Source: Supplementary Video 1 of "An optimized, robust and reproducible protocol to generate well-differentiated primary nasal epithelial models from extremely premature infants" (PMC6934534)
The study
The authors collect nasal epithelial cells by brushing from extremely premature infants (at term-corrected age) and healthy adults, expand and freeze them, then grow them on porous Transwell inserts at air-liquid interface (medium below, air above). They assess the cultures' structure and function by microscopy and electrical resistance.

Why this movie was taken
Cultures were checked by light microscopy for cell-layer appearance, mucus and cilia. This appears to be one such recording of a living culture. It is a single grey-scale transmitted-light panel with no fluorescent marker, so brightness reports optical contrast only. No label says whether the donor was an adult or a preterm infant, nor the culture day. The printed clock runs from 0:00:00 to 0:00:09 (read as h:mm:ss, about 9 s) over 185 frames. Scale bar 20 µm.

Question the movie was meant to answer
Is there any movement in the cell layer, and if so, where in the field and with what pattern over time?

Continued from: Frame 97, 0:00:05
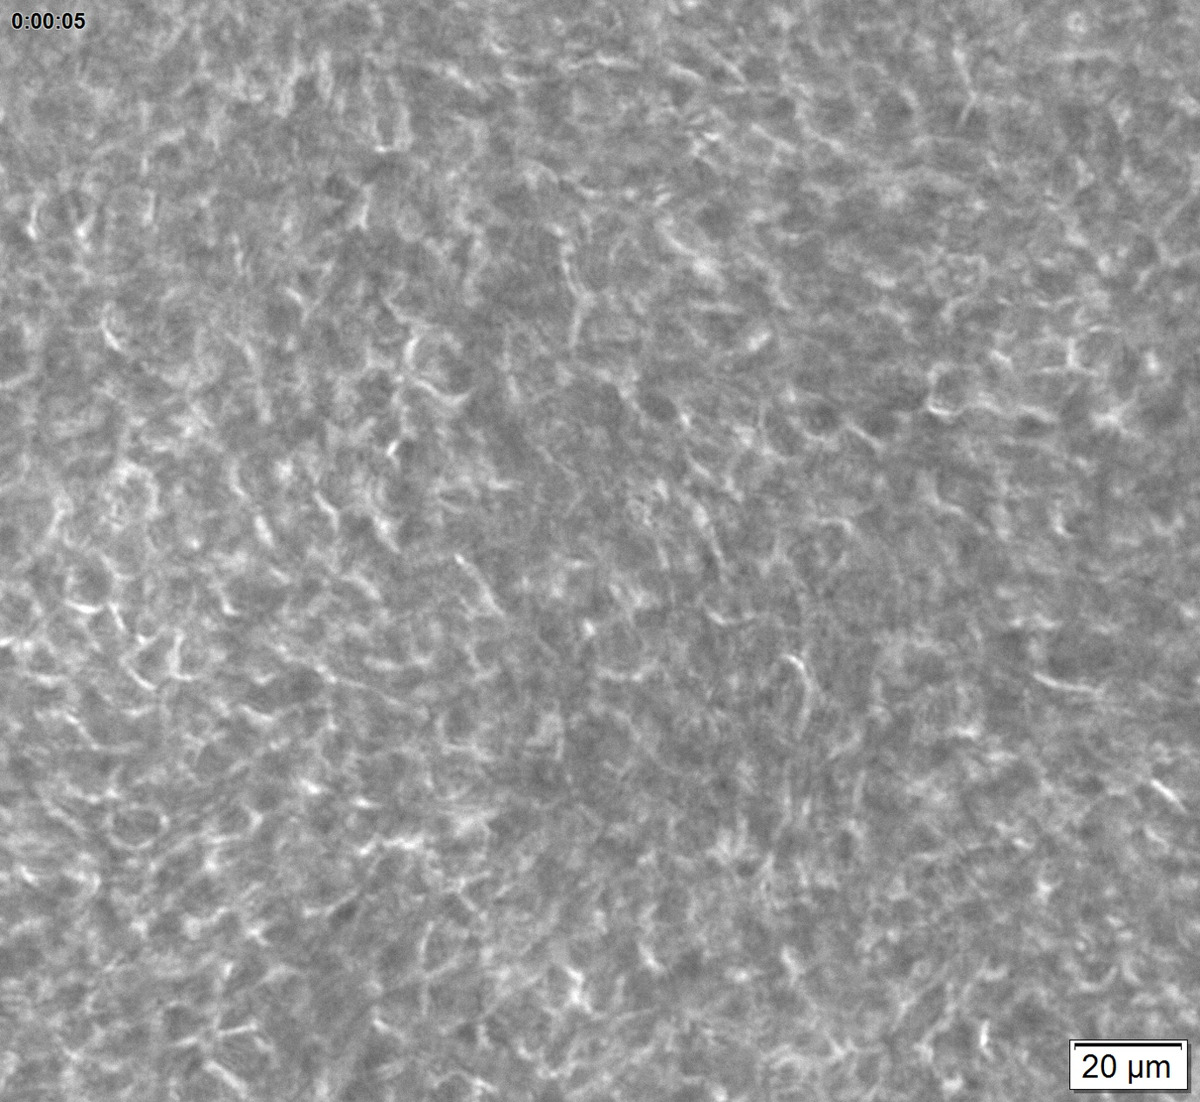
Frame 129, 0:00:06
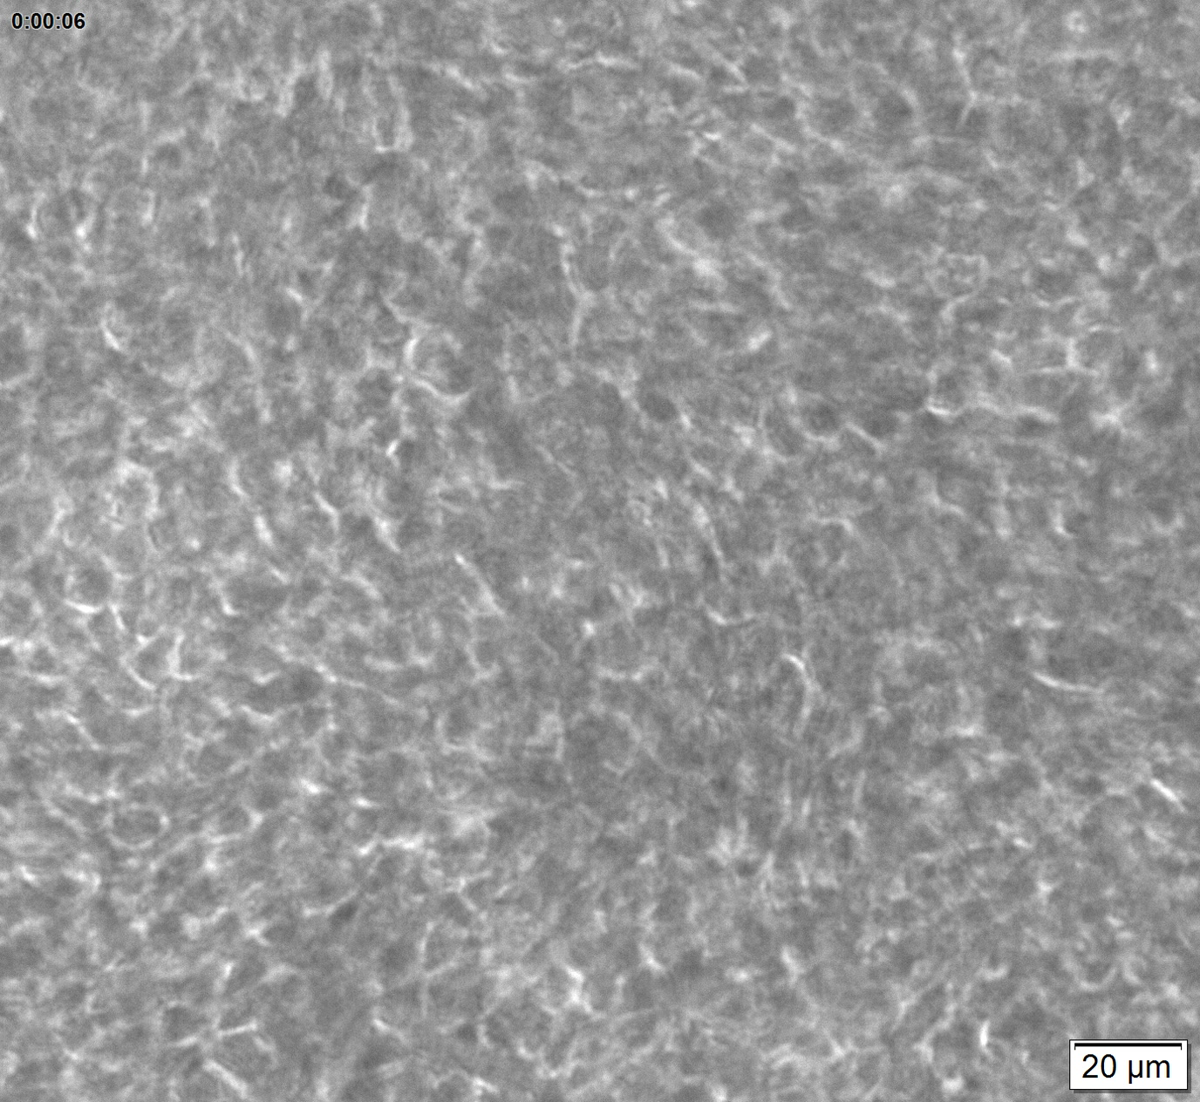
The bright-edged cell is slowly losing its upright edge from view, and this is not a passing flicker. That edge has lost about a tenth of its contrast since the fifth second began, well beyond its variation from one instant to the next, and the upper rim fades with it. The lower edge persists and is slightly brighter. Just above this cell, a curved profile and a small ring have become easier to trace.

Fading in one place with sharpening next to it suggests that overlying or underlying material is sliding through this strip, veiling some edges and uncovering others. A slight change in the height of a few cells could contribute, although the cells have not moved sideways. Loss of a junction is a weaker explanation, because the cell keeps its place and its neighbours stay in contact.

Elsewhere the long arc and the oblique border hold their places, and the fast oscillation continues unchanged. That activity is best explained by beating cilia, with the still patches beside it showing that noise is smaller; no shaft is resolved.

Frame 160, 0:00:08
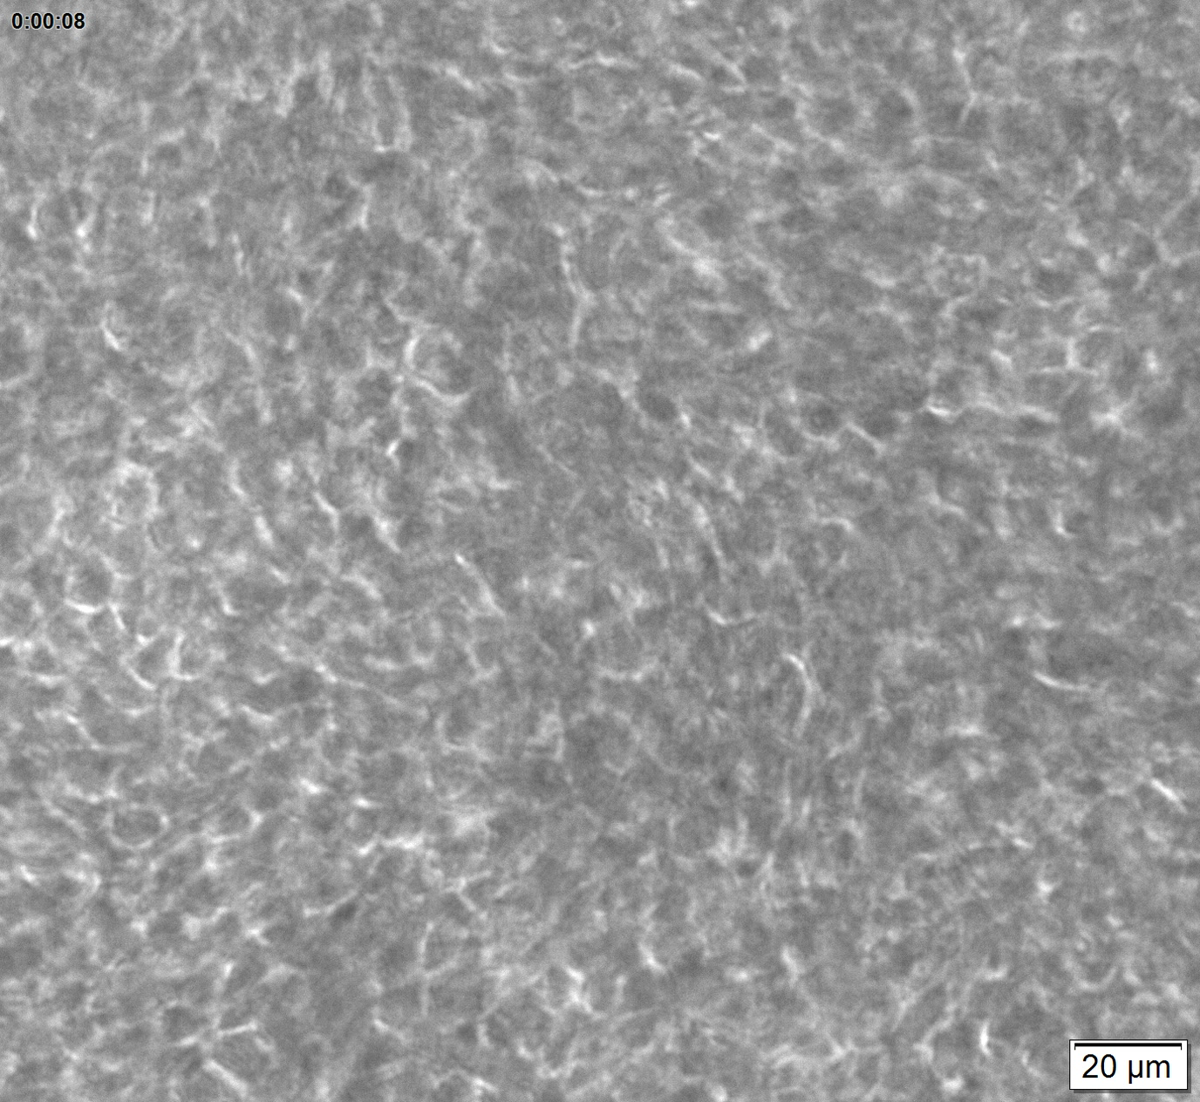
The slow drift through the strip continues near the end of the recording, while the cells below stay anchored and cilia over most of the sheet probably keep beating at the same strength. Between the rounded cell profile right of the arc and the oblique border, a bright patch has lost part of its extent, and the far end of the oblique border has dimmed. These changes over nearly two seconds are more than twice what happens between neighbouring instants, whereas the long arc and the streaks below it are unaffected.

Cell junctions and attachment to the insert probably hold the sheet still, so the loss of contrast is better explained by a film or loose material passing over or under these cells than by the cells crawling. The sliding contrast itself acts as a crude tracer, but it has no sharp particle whose path could be followed.

Outside the strip nothing accumulates, as expected of cilia repeating their strokes. The frames therefore support lasting oscillation and a slow local drift, without showing that one drives the other.

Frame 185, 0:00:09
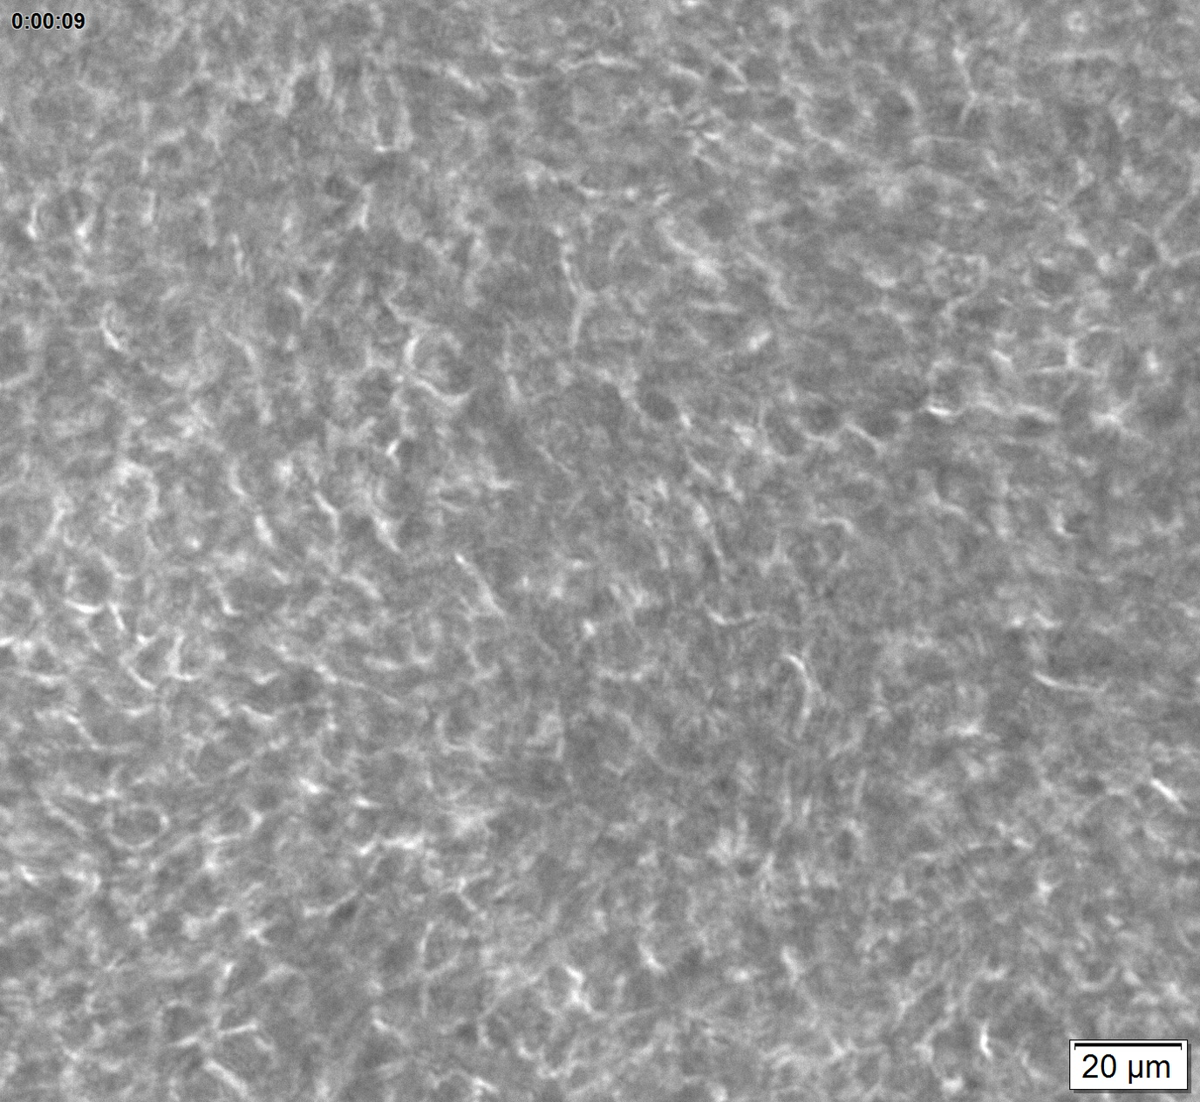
The epithelium ends the recording as a continuous, anchored sheet whose ciliated areas are still oscillating as strongly as at the start. In about nine seconds the sheet has shifted by less than 0.1 µm, and no cell has divided or changed places. The long arc, the short oblique border and the bright bar-like edge to the lower right still hold their positions.

The oscillation occupies most of the sheet, repeats at an apparent four to seven times a second and differs in rate between neighbouring patches about the size of a cell. Still patches up to about 35 µm across lie between them. This is best explained by many ciliated cells, each beating at its own rate, with groups of non-ciliated or out-of-focus cells among them. Because of the slow frame rate, the true rate could instead be about 11–14 per second.

The strip along one side has kept changing to the end, with contrast sliding at roughly 1 µm per second, so it no longer matches its first appearance. It could be slow mucus movement, but without particles or a label, clearance by these cilia remains unestablished, as does any travelling wave.

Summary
This human nasal epithelium is a confluent sheet that stays anchored for about nine seconds while two kinds of motion occur over it. Cell borders such as the long arc keep their places to within 0.1 µm, so there is no migration. In such cultures, junctions and basal attachment hold the cells, while ciliated cells use ATP-driven dynein to bend cilia and move surface mucus.

First, most of the sheet oscillates rapidly from 0:00:00 to 0:00:09 without weakening. The texture over the cells partly returns every three frames or so, an apparent four to seven cycles per second. Still patches up to about 35 µm across lie between the active areas. Ciliary beating is the best explanation, although no single cilium is resolved.

Second, a strip along one side changes slowly and lastingly. The bright-edged cell there loses its upper rim and almost a third of the contrast of its upright edge between 0:00:03 and 0:00:09, while its lower edge persists and nearby profiles sharpen. The changing contrast slides at roughly 1 µm per second over cells that stay put, perhaps as a film of mucus or loose material.

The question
Yes, there is movement, but not of the cells themselves. The fast oscillation covers roughly four-fifths of the field, with similar coverage in both halves and somewhat greater strength in the middle. It is steady through the whole recording. It is not camera noise or lamp flicker, because still patches in the same frames lack it and different sites have different rates. Patches about the size of a cell share one rate while their neighbours often have another, so the sheet does not beat as one. The true rate is uncertain, because at 18.5 frames per second an apparent four to seven per second could really be 11–14; nasal cultures elsewhere beat at 5–17 Hz when warm and 2–5 Hz at room temperature (PMC12193728).

The slower movement is confined to the strip along one side, is already measurable by 0:00:01, and keeps one general direction. It explains the late-fading edge in the kymograph; the fine beading there fits the fast oscillation. No travelling wave was identified, and effective mucus clearance is not shown.

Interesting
First, neighbouring cell-sized patches beat at different rates. This suggests that each ciliated cell sets its own rate with little coupling to the next, possibly because the culture is still maturing. I am confident of the patchwork and less so of the reason. Recording above 100 frames per second at a known temperature would give true rates and show whether waves pass within or between cells.

Second, the still patches could be groups of secretory or other non-ciliated cells, or ciliated surfaces lying out of focus. I have moderate confidence in the first reading. Imaging several depths, then staining the same field for acetylated tubulin and MUC5AC, would separate them.

Third, the sliding contrast moves at only about 1 µm per second, far below the roughly 200 µm per second reported for mucus at the edge of bronchial cultures (PMC5799192). Thick or tethered mucus, poorly aligned strokes or passive flow could explain this, and I am unsure which. Surface beads, with a comparison before and after washing off mucus and with beating blocked, would show whether cilia drive it.

